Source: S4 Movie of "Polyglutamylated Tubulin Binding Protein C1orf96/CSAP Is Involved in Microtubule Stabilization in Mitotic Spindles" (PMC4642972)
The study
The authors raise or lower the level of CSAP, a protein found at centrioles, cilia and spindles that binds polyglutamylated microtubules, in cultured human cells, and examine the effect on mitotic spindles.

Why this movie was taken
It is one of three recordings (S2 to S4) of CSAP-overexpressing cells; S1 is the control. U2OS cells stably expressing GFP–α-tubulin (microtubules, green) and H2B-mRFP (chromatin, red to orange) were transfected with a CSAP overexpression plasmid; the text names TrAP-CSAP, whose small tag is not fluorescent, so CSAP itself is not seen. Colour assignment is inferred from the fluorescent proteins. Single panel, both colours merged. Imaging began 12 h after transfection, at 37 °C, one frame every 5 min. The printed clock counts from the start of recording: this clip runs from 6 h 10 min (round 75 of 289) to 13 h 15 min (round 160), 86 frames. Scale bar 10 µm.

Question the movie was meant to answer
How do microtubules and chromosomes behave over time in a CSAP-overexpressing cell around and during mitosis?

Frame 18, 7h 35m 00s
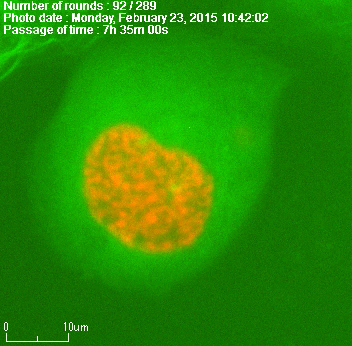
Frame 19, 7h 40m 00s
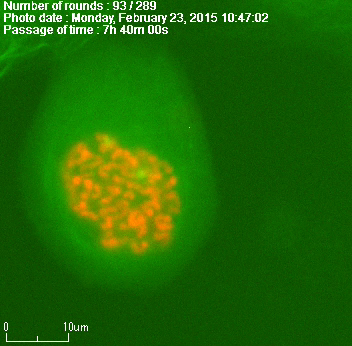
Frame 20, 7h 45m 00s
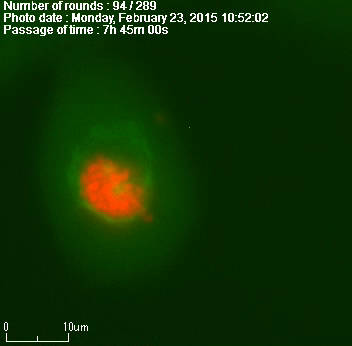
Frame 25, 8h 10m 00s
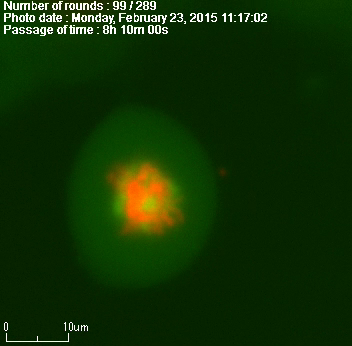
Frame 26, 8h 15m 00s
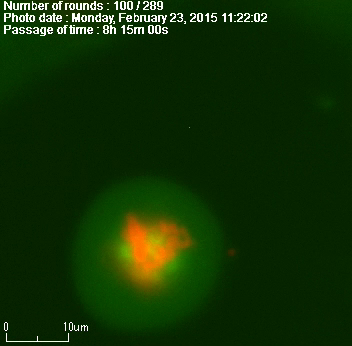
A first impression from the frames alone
A nearly closed tubulin shell forms off-centre around the chromosomes and collapses as a third focus appears on its chromosome-free side. Seen: at 7h45m GFP-tubulin outlines a shell around both the compact chromosome mass and an empty region beside it. By 7h55m the shell is gone and a bright focus sits at the edge of the mass on that formerly empty side, while tubulin foci remain inside the mass. By 8h15m three centres lie in the bays of a Y-shaped chromosome cluster. Because the shell encloses more than the chromosomes, it probably does not form on chromatin; it may follow nuclear membrane remnants or swept-in cytoplasmic microtubules. Inference: incompletely disassembled, perhaps CSAP-stabilised, non-centrosomal microtubules are gathered into an extra pole. That would be a route to multipolarity without centriole amplification or pole fragmentation.

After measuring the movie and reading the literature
Microtubule ring closes around chromosomes, making extra clumps
In all three filmed cells with too much CSAP, but not in the one control cell, a ring or broken ring of microtubules appears around the chromosomes just after the nucleus opens and becomes extra clumps, and in one of the three the film suggests that it is gathered from old microtubules near the cell edge.

At mitotic entry a cell normally dismantles its interphase microtubules and builds a spindle from two centrosomes. The one S1 control cell does this, with no ring around its chromosomes. In 3 of 3 CSAP-overexpressing cells a ring or broken ring of tubulin appears just after breakdown and is followed by extra clumps.

In S4, two foci that look like centrosomes are visible before breakdown. In frame 20 tubulin outlines a nearly closed shell, about 6.5 µm in radius, around the chromosomes and an empty space beside them; five minutes later its radius is 5.2 µm. Display scaling is steady over these frames. The shell does not vanish by 7h55m, as first reported; it presses onto the chromosomes and stays traceable to frame 25. On its empty side an arc condenses into a focus off the chromatin, about 4.7 µm from the nearer inner focus. Both inner foci remain. The new focus then fades and the cell moves, so its link to a later pole is not shown.

Where does the ring come from? The first thing to say is that the deciding tests cannot be run here, and the one that could be run gave a mixed answer. In S2, thin bundles lie well outside the nucleus one frame before the ring. In S3, arcs lie above and below the nucleus, but the nuclear rim is equally strong and mean signal peaks at the chromatin hull. In S4, no precursor stands out, and signal outside the centrosomes grows 40% in 25 minutes. Clear edge bundles are therefore 1 of 3. I favour retained microtubules gathered inward, probably with growth, at about 50%; growth at the nuclear envelope is the main rival.

The source paper plots the S2 ring in Fig 2B, shows fixed cells with asters in rings or arcs (Figs 1, 4, 6), and reports asters without centrosome fragmentation, reading them as nucleation from the nuclear envelope or de novo. It does not describe the shrinking shell or the earlier edge bundles. A similar failure is known: a MAP7 domain that cannot be phosphorylated, or low Taxol, leaves interphase microtubules that clump, and under Taxol yield multipolar spindles. What is left as new is small: a CSAP case, and its shell form.

Limits: three treated cells and one control from another day, five-minute intervals, no centriole or membrane marker, CSAP unseen. Photoconverting edge microtubules before breakdown, with centrin, would decide.

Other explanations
1. New growth at the nuclear envelope or its remnants (the authors' reading), about 30%. FOR: S3 ring at the chromatin hull and strong rim; no outside precursor in S4; +40% excess in S4. AGAINST: S2 frame 15 bundles lie beyond the nuclear outline before the ring. A rim of microtubules exists before breakdown in all four cells, control included (relative ridge 15-40), so retention of that rim would look the same as growth there.
2. Gathering plus growth: compatible with everything measured; not separable, counted in the best explanation.
3. Chromatin-driven (Ran) nucleation, about 5%. AGAINST: the S4 shell stands off the chromosomes on one side.
4. Edge focus is a third centrosome or fragment, about 12%. FOR: no centriole marker in the movie; 44% of TrAP-CSAP cells had three or more gamma-tubulin poles in the paper. AGAINST: only two persistent inner foci; the focus condenses from a shell arc; 71% of multipolar GFP-CSAP cells had two gamma-tubulin foci.
5. Artefact of scaling, bleed-through or compression, under 2%: ring is not where red is brightest, and scaling is stable in frames 20-25.
6. Normal microtubule clearing, exaggerated or simply caught by chance: not excluded, because only 1 control cell, imaged every 5 min on another day, was available.

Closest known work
Nearest opened: PMC5778756 (Mchedlishvili 2018). Same: a non-phosphorylatable MAP7 domain or 1-2 nM Taxol keeps interphase microtubules through breakdown in HeLa cells; they form clumps inside or outside the spindle, with multipolar spindles under Taxol; dynein movement suggested. Differs: not CSAP, not U2OS; passages read describe clumps, not a shell around the chromosomes. Left as new: a CSAP case, the shell shape and shrinkage (S4), and one cell (S2) with edge bundles before the ring.
PMC4642972 (source, opened): same movies; nucleation at the nuclear envelope or de novo.
Rusan 2002 J Cell Biol (title only, reference 58; not opened): dynein-dependent microtubule transport in prophase/prometaphase, a possible mechanism.
PMC7328010, PMC9031645 (search abstracts only): microtubule cages or perinuclear rings in worm oocytes and maize meiosis.
PMC317275 (abstract only): non-centrosomal microtubules in fly spermatocyte spindles.

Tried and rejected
Chromatin-centred polar profiles mix shell and spindle; the normal control spindle also scored as ridge (0.49 at frame 17), so the absence in S1 rests on inspection of panels. Refitted around the shell. First spot detector failed in frames 18-19 because text and scale bar dominated; rerun with a noise threshold, ignoring scale-bar hits at y=297. S2 frame 15 and 17 automatic ring fits lock on mixed structures and are not used for areas. Mean green against distance from chromatin averages out broken arcs, so a ridge test by zone was added; it weakened the gathering reading for S4 and S3, and its zones are fixed to the old nucleus, so they do not follow the control cell, which moved away. Dropped: edge focus becomes a third pole; a claim that all three cells gather edge microtubules.

